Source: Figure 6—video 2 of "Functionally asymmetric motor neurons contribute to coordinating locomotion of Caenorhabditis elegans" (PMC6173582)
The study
The authors use optogenetics, behavioural analysis and calcium imaging to study the AS class of cholinergic motor neurons in the ventral nerve cord, including their connections with the premotor interneurons AVA (backward) and AVB (forward).

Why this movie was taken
It is an example recording from the test of AVB-to-AS signalling. The worm is immobilised on an agar pad and was raised with all-trans retinal (ATR), which ChR2 needs to work. AS neurons express the calcium sensor GCaMP6 (brighter when calcium rises) and mCherry; ChR2::YFP is driven by the sra-11 promoter in AVB, AIA and AIY. The strain is probably ZX2128 (lite-1 background). Blue light (470 nm, 1.2 mW/mm2) activates ChR2 and also excites GCaMP6; a "Blue light on" label marks it. Single panel; the dark-blue image is probably a false-colour intensity scale, but no key is visible in the frames supplied. The paper measured AS3 (anterior) and AS8 (posterior); which cells are in view is not stated. Methods give 20 frames/s; the caption says playback is 3x (75 f/s), which does not match exactly. No clock or scale bar is visible in the frames supplied.

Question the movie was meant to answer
Does the GCaMP6 signal in AS neurons change while AVB is photostimulated, and if so, how and when?

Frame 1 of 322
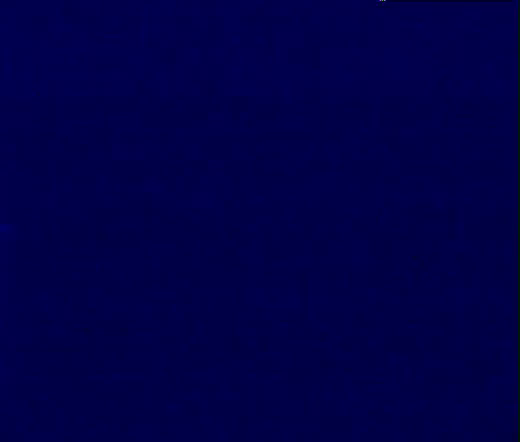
The circuit here links a forward-command interneuron to motor neurons. AVB sends processes along the ventral nerve cord and contacts the cholinergic AS neurons, which in turn excite dorsal body-wall muscle and the VD neurons that inhibit ventral muscle, so AS activity should favour dorsal bending. Wiring studies describe both electrical and chemical contacts between the premotor interneurons and AS cells. With retinal supplied, blue light should open ChR2 and depolarise AVB. If that drive reaches AS, calcium should enter through voltage-gated channels and brighten GCaMP6. AIA and AIY also carry ChR2, so an indirect route remains possible, while the lite-1 background reduces the worm's own blue-light response.

At this moment AVB is probably not yet being photostimulated: no "Blue light on" label appears, and no AS cell body or process stands out from the nearly uniform, dim field, even when brightened. This darkness does not show that AS neurons are silent, because without blue excitation GCaMP6 cannot report their calcium. The same light starts both stimulation and readout, so the first jump in brightness will partly be sensor excitation; only changes after it can suggest a calcium response.

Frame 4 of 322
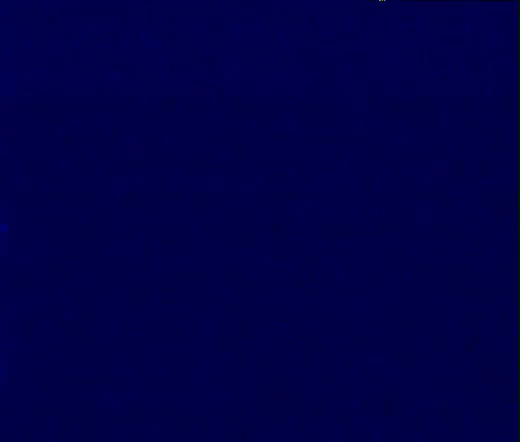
AVB is probably still unstimulated, with its ChR2 closed, and the calcium state of the AS neurons remains unreadable. No AS cell body or process emerges from the dim field through frame 4, no "Blue light on" label has appeared, and the slight mottling changes no more than it flickers from one frame to the next.

The interval is only about 0.15 s if every acquired frame was kept at 20 frames/s, but that is long enough to be informative about the light. Blue excitation should make even resting GCaMP6 fluoresce within a single frame, before any synaptic drive from AVB could build up calcium in AS cells. The lack of such a step supports the earlier reading that the light is off. These frames therefore give a dark background level, not a resting-calcium baseline for AS neurons, and they neither support nor weaken AVB-to-AS signalling.

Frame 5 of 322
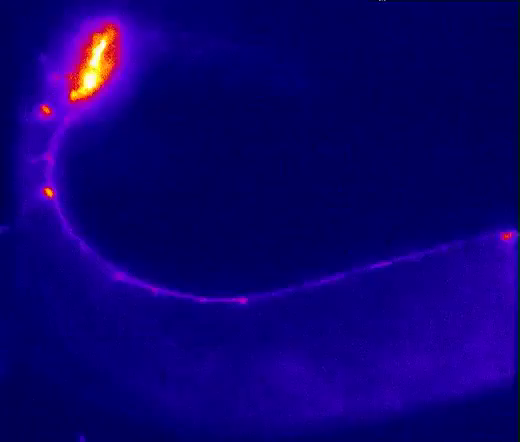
Blue light has almost certainly just come on, so ChR2 should now be opening and depolarising AVB while GCaMP6 in the AS neurons becomes readable. The nerve cord and several compact cell bodies appear together between two consecutive frames, probably within about 50 ms, although no legible "Blue light on" label is visible. Such a simultaneous step fits excitation of fluorophores already in the cells better than calcium entry driven by AVB, so this frame is the nearest available to an AS resting level.

The cell bodies beside the cord are probably AS neurons, and the short side branch between two of them may be the start of a commissure toward the dorsal cord. The much brighter mass at the cord's end is probably the head ganglia, where ChR2::YFP in AVB, AIA and AIY could add calcium-independent signal. YFP in AVB axons may also contribute along the cord, so the separate cell bodies are the safer calcium readout.

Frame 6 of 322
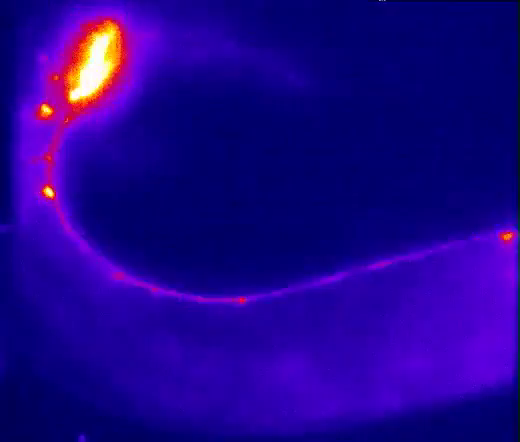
AVB is probably in its first tens of milliseconds of depolarisation, but most of this second brightening looks like blue excitation reaching full strength rather than calcium entering AS neurons. The cell bodies beside the cord, the cord itself and the probable head ganglia all brighten together. So does the diffuse glow of the surrounding body, which is probably largely autofluorescence and should not follow AS calcium. The simplest explanation is that the light came on partway through the previous exposure.

That corrects the last note: frame 5 was probably only partly illuminated, so it underestimates resting AS fluorescence, and frame 6 is a better starting reference.

A small early calcium rise could be hidden in this step, because ChR2 opens within milliseconds and electrical contacts can pass depolarisation quickly. GCaMP6, however, usually takes tens to hundreds of milliseconds to report it. A continued rise in AS cell bodies while the body glow stays level would be better evidence of AVB drive.

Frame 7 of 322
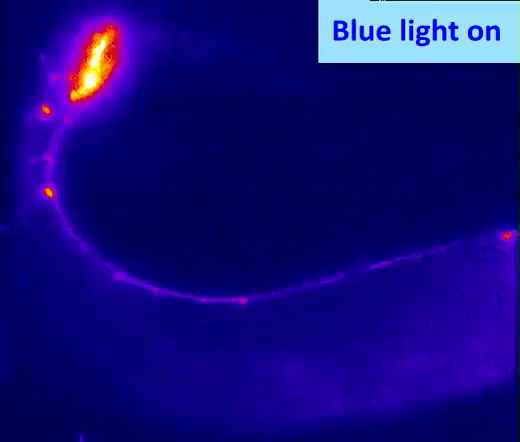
AVB and the AS neurons reveal nothing new here, because this frame is almost certainly the first lit instant shown a second time. The cell bodies along the cord, the cord, the probable head ganglia and the body glow all return to the levels they had in frame 5. Their fine detail matches that frame too, with only the "Blue light on" label added. Frames 5 and 6 differ from each other about ten times more than frames 5 and 7 do.

A real dip is unlikely: GCaMP6 usually takes hundreds of milliseconds to lose signal after calcium falls, and inhibition of AS cells could not darken tissue without the sensor or restore exactly the earlier brightness. The labelled part of the recording was probably joined on so that it restarts at light onset.

AVB is therefore still at the very start of its depolarisation in this image, and the label marks the join rather than the moment ChR2 began to open. Frame 6 remains the better starting reference for AS fluorescence, and the light-on clock should be counted from this repeated onset.

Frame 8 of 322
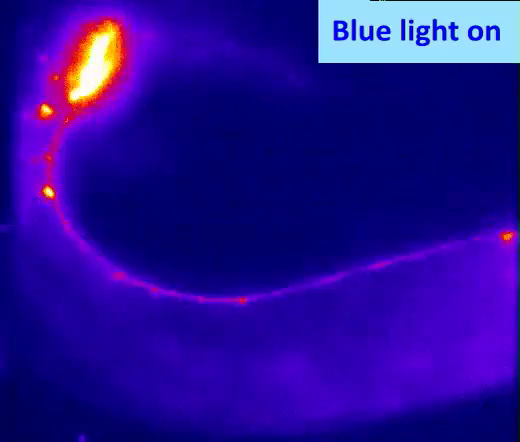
AVB is again shown in its first tens of milliseconds under blue light, because this frame appears to repeat frame 6 just as the last one repeated frame 5. The probable AS cell bodies, cord, head ganglia, body glow and faint tissue beyond the ganglia all return to their frame 6 levels, so the brightening is the same arrival of excitation seen before and not a second event.

The AS neurons therefore still give no evidence of calcium entry. ChR2 opens within milliseconds, and electrical contacts could already be passing depolarisation along, but GCaMP6 is too slow to show much of it yet, and the illumination step would hide a small rise.

The cells keep their positions, so the worm has not moved or refocused. The head ganglia look saturated, so further increases there would be hidden; the separate cell bodies along the cord remain the better readout once the light is steady.

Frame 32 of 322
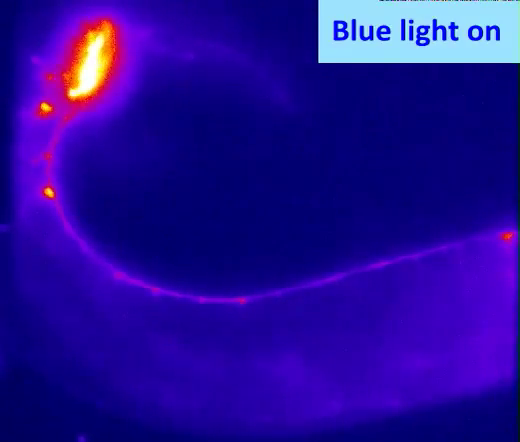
AS neurons show no calcium rise during roughly the first second of sustained AVB photostimulation; their signal falls instead. Excitation first takes a last small step up in frame 9, when the body glow gains about 8%, which makes frame 9 the first fully lit reference. After it the probable anterior and most posterior AS cell bodies lose a little under a quarter of their signal above local background, and the mid-body one loses about a third. Most of the cord dims as well, while the body glow loses only about 12%.

The gradual, shared decline probably includes photobleaching of GCaMP6, with YFP in AVB axons fading in the cord. The cells lose more than the autofluorescent body, so a real fall in AS calcium, or the decay of a transient hidden in the light onset, is also possible. GCaMP6 has had ample time to report a strong, fast response, so drive from AVB is weak, delayed or masked here. The saturated core of the head ganglia also narrows, by bleaching, tilt or both.

The snout shifts slightly toward the probable ventral side, mostly late in the interval. Head muscles probably retain some movement, but AS neurons chiefly drive dorsal body muscle, so this is not evidence of AS activation.

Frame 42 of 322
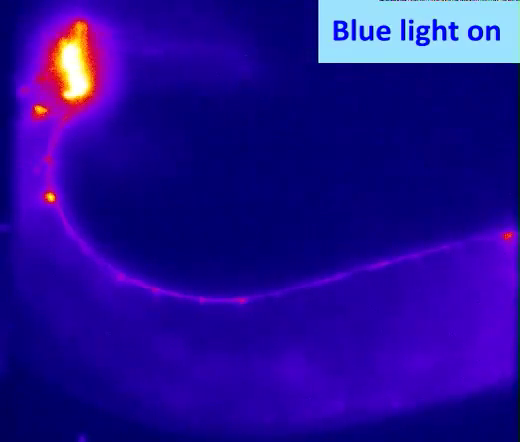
The head and neck muscles change their contraction while the AS neurons again show no calcium rise, after roughly another half second of AVB photostimulation. The probable AS cell body at the anterior bend becomes rounder but not convincingly brighter. The most posterior one, which hardly moves, and the mid-body one each dim slightly. A strong, sustained AVB-to-AS response is therefore still not evident.

The head draws back progressively, its ganglia rotate toward the outer, probably dorsal, side, and the snout loses some of its ventral curl. The anterior-bend cell body slides slightly toward the tail while the mid-body cord stays nearly fixed, so the anterior body is probably shortening or slipping locally. Local head motor circuits could produce this; dorsal drive from AS is possible, but no matching calcium rise supports it.

As the head turns, the ganglia's saturated core broadens slightly, so its size depends partly on tilt. The broadening is small and the dimming is shared with the cord, so bleaching may also have contributed to the earlier narrowing.

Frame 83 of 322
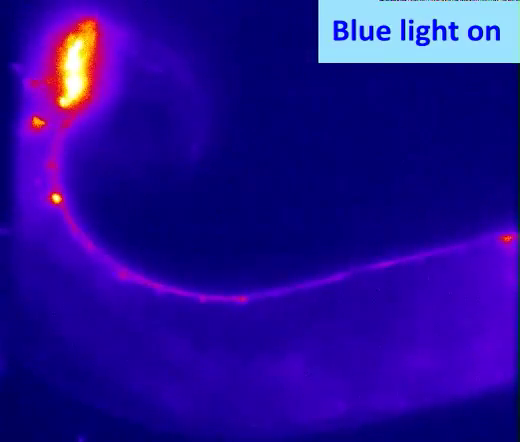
The AS neurons begin to gain calcium along the whole visible cord, starting about 3 s into AVB photostimulation. Until about frame 60 the mid-body cell keeps dimming and the others stay flat. Between frames 61 and 69 the probable anterior, mid-body and most posterior AS cell bodies all turn upward, and by frame 83 they stand about 20%, 40% and 13% above their low points. The cord brightens over its whole length and two smaller cell bodies between the anterior and mid-body cells rise as well, while the body glow stays level, so stronger excitation is unlikely.

Near-synchronous onset in cells far apart fits a shared input such as AVB, whose axons run the length of the cord. The delay is long for direct electrical coupling alone, so slow build-up of AVB drive, an indirect route through AIA or AIY, or feedback from movement are all possible.

Head muscles contract ventrally over the same period: the snout, nearly straight until about frame 56, curls into a hook, mostly by frame 74. AS drive to dorsal muscle would not directly produce that bend, so head circuits probably do. The bend also shifts the anterior cell and cord slightly, so some refocusing, or AVB's YFP in the cord, could contribute.

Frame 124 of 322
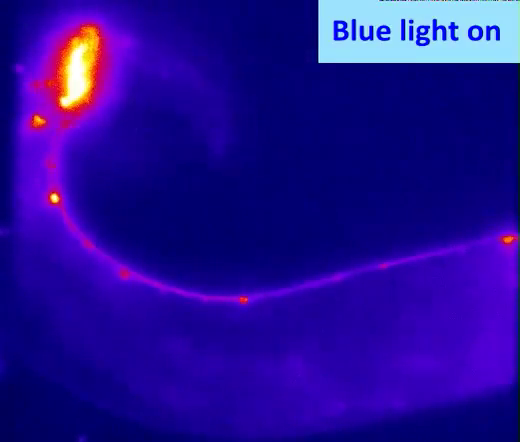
The AS neurons keep gaining calcium through about 4 to 6 s of AVB photostimulation, but at different rates along the cord. The probable anterior AS cell body nearly levels off by about frame 100. The most posterior cell body climbs steadily by about a third and the mid-body one by about two thirds, without any rise in the body glow. The two smaller cell bodies between the anterior and mid-body cells brighten too. Continued growth over seconds suggests sustained input that AS cells accumulate slowly, rather than a brief transient. The posterior cell lies at the image edge, so position or focus could affect its size of change.

The cord itself peaks near frame 100 and then fades somewhat while the mid-body and posterior cell bodies go on rising. Calcium may be lasting longer in cell bodies than in processes, or YFP bleaching and focus may be lowering the cord.

Head muscles hold the ventral hook, briefly relax it near frame 117, then partly restore it. The anterior cell shows no matching change, so its signal is unlikely simply to follow snout posture.

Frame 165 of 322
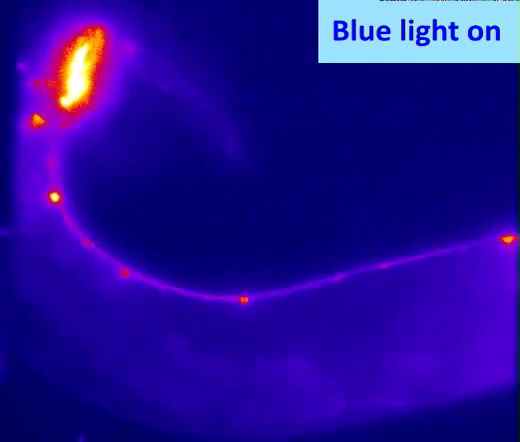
The AS neurons are still gaining calcium in the mid-body and posterior cord through about 6 to 8 s of AVB photostimulation, while the anterior cell holds a plateau. The most posterior AS cell body rises by almost another fifth and the mid-body one by about a seventh, its centre becoming brighter. The probable anterior AS cell body barely changes, and the body glow does not rise. Bleaching would lower these signals, so continued calcium entry is the likelier reading. ChR2 usually settles to a sustained current under constant light, and C. elegans motor neurons can respond in a graded way, so steady AVB drive could support this slow climb, though an indirect route is not excluded. The cord just ahead of the mid-body cell fades over the same time, so the gain is confined to cell bodies.

The head muscles relax the ventral hook, tighten it again around frame 145, then open it most by frame 165. The mid-body cord hardly moves and the anterior cell does not follow this alternation, which strengthens the view that head circuits drive the snout separately and that snout posture does not explain the AS signal.

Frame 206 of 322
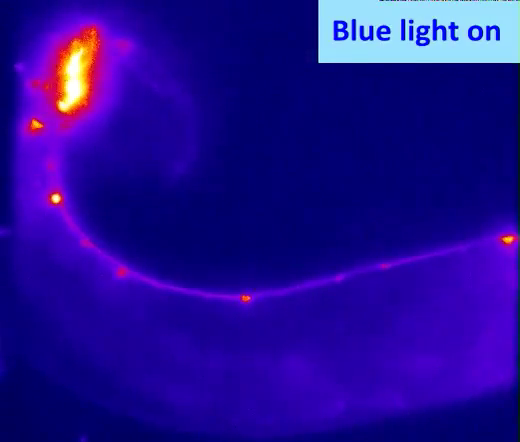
The AS neurons approach a common plateau through about 8 to 10 s of AVB photostimulation. The most posterior cell body gains about another seventh, most of it before frame 185, and then levels off. The probable anterior AS cell body edges up by several percent with its bright core intact, and the mid-body one stays near its earlier level, while the body glow does not rise. Persistence despite likely bleaching fits sustained drive, though its route remains unresolved.

Head muscles quickly restore the ventral hook by about frame 172, then adjust it and tighten it again by frame 206. The anterior cell stays bright throughout, further separating its signal from snout posture.

In the second half, the two cell bodies flanking the mid-body cord move slightly apart, while the cord just anterior shortens. Ventral muscle is probably relaxing locally in one region and contracting in the next. AS excitation of VD neurons could assist the relaxation, but slight body slip or rolling could produce so small a shift.

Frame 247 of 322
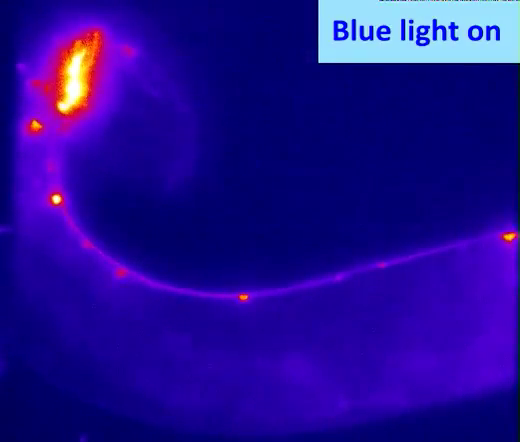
The AS neurons still hold raised calcium through about 10 to 12 s of AVB photostimulation. The probable anterior and most posterior AS cell bodies stay almost unchanged, while the mid-body one gains about a seventh, mostly in the first half of the interval, and its centre becomes brighter. The body glow does not rise. A plateau this long suggests that sustained input keeps calcium entry balanced against clearance, although direct and indirect routes from AVB, AIA or AIY remain indistinguishable here.

The head muscles change again: the snout tip fades and loosens from its hook, mostly between frames 227 and 240, then becomes slightly more distinct. Part of this may be the tip tilting out of focus. The anterior cell again does not follow.

The mid-body cord slides slightly toward the head, while the stretch in front of the most posterior cell lengthens. This continues the earlier local relaxation or body slip; no matching AS change separates the two.

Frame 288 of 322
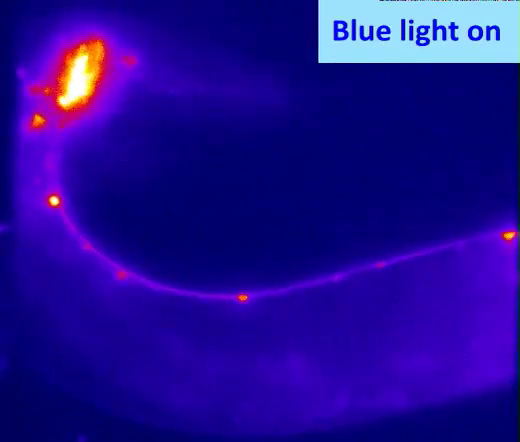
The head muscles release the ventral bend while AS calcium stays on its plateau, about 12 to 14 s into AVB photostimulation. The snout holds its hook until about frame 267, then opens at an accelerating rate and is nearly straight by frame 288. Such a fast swing suggests that ventral head muscle relaxes as dorsal muscle contracts, though stored bend in the cuticle could help.

The probable anterior AS cell body keeps its bright core throughout, and the most posterior one stays level. No AS rise precedes the swing, so head motor neurons such as SMD and RMD are likelier drivers. AIY, which also carries ChR2, could influence them through interneurons such as RIA.

The mid-body AS cell body loses some of its recent central brightness. That may be a small local fall in calcium, bleaching or a focus shift; it does not amount to the plateau ending. The head ganglia turn with the swing, so their broader saturated core is not a reliable sign of activity.

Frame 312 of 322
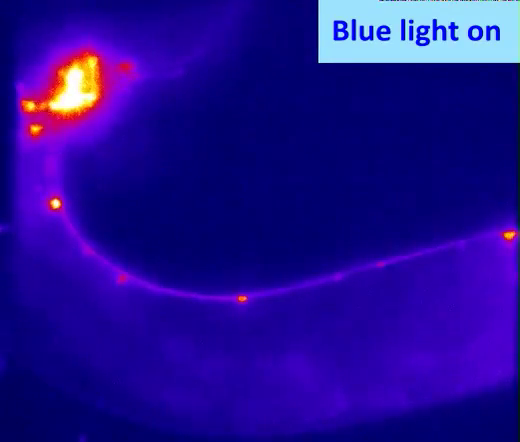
The head muscles carry the snout past nearly straight into a dorsal swing while the AS neurons stay on their calcium plateau, about 14 to 15 s into AVB photostimulation. The swing is fastest just after frame 288 and slows by about frame 300, as dorsal head muscle probably contracts against relaxing ventral muscle. The probable anterior AS cell body keeps its bright core, perhaps slightly smaller by frame 312, and the mid-body and most posterior ones stay near their earlier levels. AS calcium therefore does not follow this swing, just as it ignored the later ventral bends, although its first rise did coincide with the original hook. Head motor circuits remain the likelier drivers.

The ganglia draw back toward the tail and rotate, and the anterior cell body and nearby cord shift slightly the same way while the mid-body cord stays put, so the anterior body is probably shortening or slipping locally. A small cell at the ganglia's dorsal edge brightens as they turn, which probably reflects tilt into focus rather than activity.

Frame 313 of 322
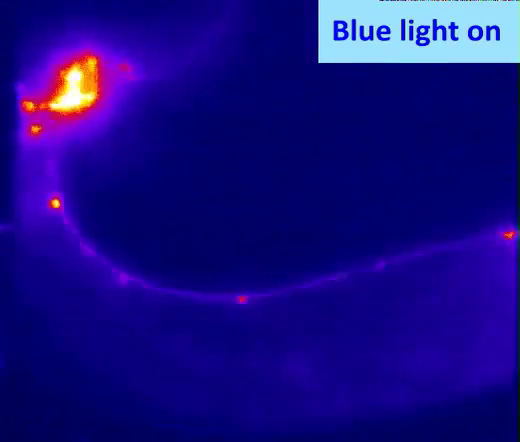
AVB is probably at the end of its photostimulation, with ChR2 about to close or already closing, and the AS neurons are losing excitation light rather than calcium. In one frame, probably about 50 ms, the anterior, mid-body and most posterior cell bodies dim together with the cord, the head ganglia and the diffuse body glow, which drops by more than a third. Body glow should not follow AS calcium, and GCaMP6 normally takes hundreds of milliseconds to fade. The cells stay in place, so refocusing or movement is unlikely.

The light probably went off partway through this exposure, mirroring the partly lit onset, although the "Blue light on" label remains. The next frames should show whether full darkness follows.

Frame 312 is therefore the last reliable AS reading, and the plateau apparently lasted until then. If the light is off, AS calcium will become unreadable just as AVB drive stops, so its decay cannot be followed here.

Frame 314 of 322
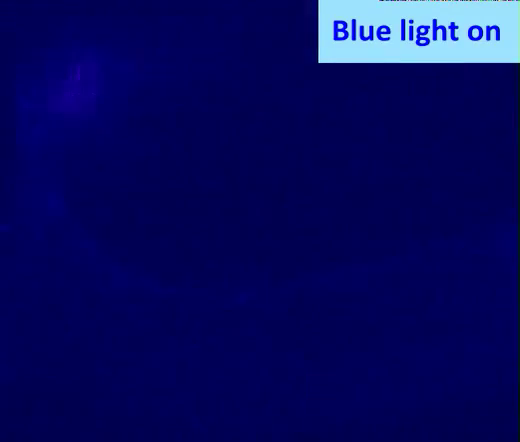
AVB has almost certainly lost its light drive, and calcium in the AS neurons is no longer readable. The anterior, mid-body and most posterior cell bodies go dark with the cord, head ganglia and body glow in one frame, probably about 50 ms. Calcium clearance could not darken the autofluorescent body, or the calcium-independent YFP expected in the ganglia, so the light itself has gone off. The "Blue light on" label stays, but it is an overlay that already failed to match the onset, so the darkness is the better guide to what AVB receives.

ChR2 usually closes within tens of milliseconds in the dark, so AVB should now be repolarising. AS calcium probably begins to fall over the following hundreds of milliseconds, but unseen. Faint, smeared ghosts of the ganglia and cell bodies remain; they are probably compression remnants or a last trace of excitation, not decaying GCaMP6 signal. Whether the AS plateau depended on continued AVB drive therefore stays untested here.

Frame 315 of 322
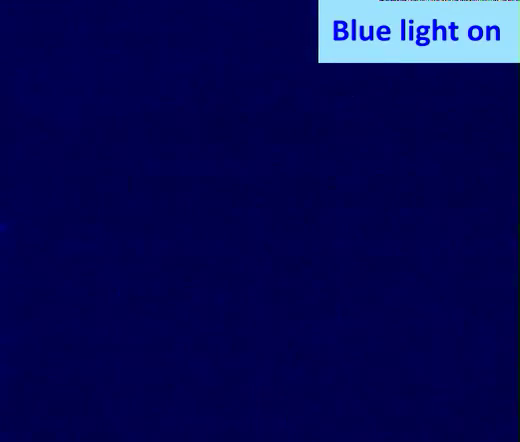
AVB is now probably repolarising in the dark as its ChR2 finishes closing, and AS calcium remains unreadable. The last faint traces of the head ganglia, anterior cell body and cord vanish within one more frame, probably about 50 ms, leaving a field as uniformly dim as before the light came on. GCaMP6 usually takes hundreds of milliseconds to release calcium and dim, and YFP in the ganglia would not fade with calcium at all, so this loss supports light-off and the reading of those traces as compression remnants, although a last trace of excitation in frame 314 would look similar.

The AS neurons probably still hold much of their raised calcium this soon after AVB loses its drive, but without excitation the sensor cannot show it. The darkness therefore says nothing about how quickly the AS response ends.

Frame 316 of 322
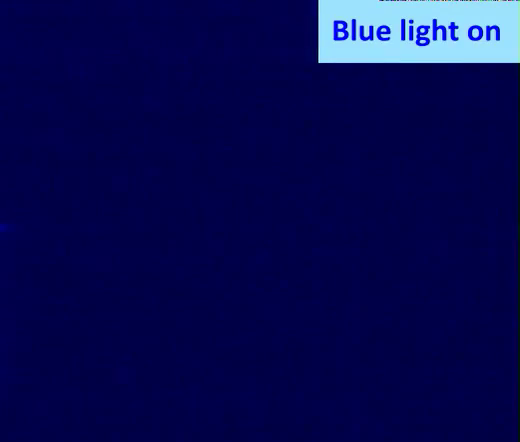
AVB is probably back near rest or close to it, and the AS neurons stay unreadable: no cell body, cord or body glow returns, and the mottling changes no more than frame-to-frame flicker.

The "Blue light on" label still stays in place over the dark field. Blue light reaching the worm should excite ChR2::YFP and body autofluorescence as well as GCaMP6, so the darkness implies that AVB is no longer being stimulated, unless detection was blocked while the light continued. AS calcium is probably declining unseen, since C. elegans motor neurons and GCaMP6 both need far longer than a few frames to return to baseline.

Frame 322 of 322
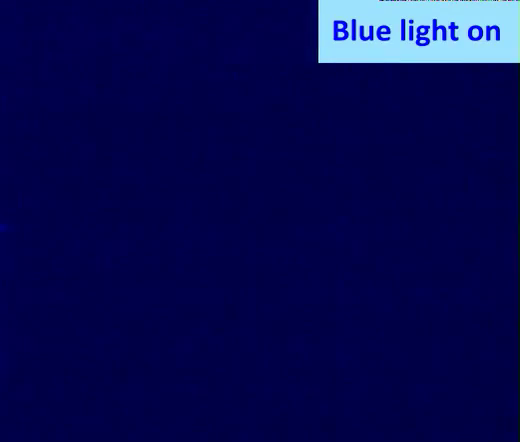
AVB has probably returned to rest after about 0.4 s of darkness, and AS calcium is probably falling, but nothing visibly changes: no cell body, cord or body glow returns through the final frame, even though the "Blue light on" label persists to the end.

The movie therefore ends without showing how AS neurons recover. Its best evidence for AVB-to-AS signalling remains the delayed brightening that began about 3 s into the light in cell bodies along the whole visible cord. The anterior cell levelled off first, the posterior one by about 9 s and the mid-body one later, and all stayed raised until light-off without following the later head bends. From their low points the mid-body cell more than doubled its signal and the posterior one about doubled. The onset coincided with the first ventral hook, so movement feedback or a small focus change could still contribute, as could YFP in the cord, and AIA or AIY could provide an indirect route. A worm raised without retinal would test whether the rise needs working ChR2, and AVB-restricted ChR2 would test the route.

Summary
AVB, a forward-command interneuron, contacts the cholinergic AS motor neurons, which excite dorsal muscle and the VD neurons that inhibit ventral muscle. ChR2 should depolarise AVB under blue light, and GCaMP6 reports whether calcium follows in AS cells. Times assume 20 frames/s and are approximate, because about one frame in nine repeats the one before.

Before frame 5 (about 0.2 s) the sensor is unlit and AS calcium is unreadable. Excitation arrives in frames 5 and 6, which are shown again as frames 7 and 8 where the label begins, and is full from frame 9. Over the next 2 to 3 s the probable AS cell bodies dim by about a fifth to a half, more than the body glow. From about frames 61 to 69 (about 3 s of light) the anterior, mid-body and posterior cell bodies and the whole visible cord turn upward together, while the body glow stays level. The anterior cell nearly levels by about 5 s; the posterior one climbs until about 9 s and the mid-body one until about 12 s. All stay raised until frame 312 (about 15 s of light). Head muscles curl the snout ventrally as the rise begins, partly release it several times, then swing it dorsally at 13 to 15 s. Darkness from frame 314 hides any recovery.

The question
Yes, with limits. AS GCaMP6 signal falls at first, then rises from about 3 s and is sustained until light-off. On the display scale, above local background, the anterior cell gains about 40% from its low point, the posterior one doubles and the mid-body one nearly triples. Against frame 9, the first fully lit frame, they end about 13%, 43% and 50% higher, while the body glow ends about 18% lower, so brighter illumination cannot explain the rise.

The movie cannot give a true resting level, because the same light starts stimulation and readout; a fast early response could be hidden in the onset and the initial fall. Nor can it show decay, exclude a small focus change when the head first bends, or separate AVB from AIA and AIY. In the companion recording with AVA stimulated, cord cells also brighten over seconds while the body stays level, so a slow rise is not specific to AVB. Neither movie is a no-retinal control.

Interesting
1. The cord and the cell bodies rise together, but the cord peaks near frame 100 (about 5 s) and fades while the mid-body and posterior cell bodies keep gaining. Calcium may persist mainly in cell bodies, or AVB's YFP may bleach and the cord lose focus. I am fairly confident of the difference, not of a calcium cause. Ratioing GCaMP6 to AS mCherry in both compartments, with a red opsin in AVB, would test it.

2. Head muscles alternate between ventral bending, release and a late dorsal swing without matching changes in AS calcium, yet the first ventral hook forms just as AS cells begin to rise. Head circuits may run independently of the ventral-cord AS neurons, perhaps influenced by stimulated AIY, or the first bend may feed back on the cord. I am fairly confident of the timing, not of its cause. Imaging SMD and RMD with AVB-only or AIY-only ChR2 would test it.

3. AS cells start rising almost together but at different speeds: half of the rise is reached at about 3.8 s in the anterior cell, 5.4 s mid-body and 6.5 s in the posterior cell. AVB drive or calcium clearance could differ along the body, though sensor level may differ between cells, the anterior cell is near the top of the display range and the posterior one lies at the image edge. Confidence in a biological gradient is low. Simultaneous AS3 and AS8 recordings across many worms, with gap-junction mutants, would test it.

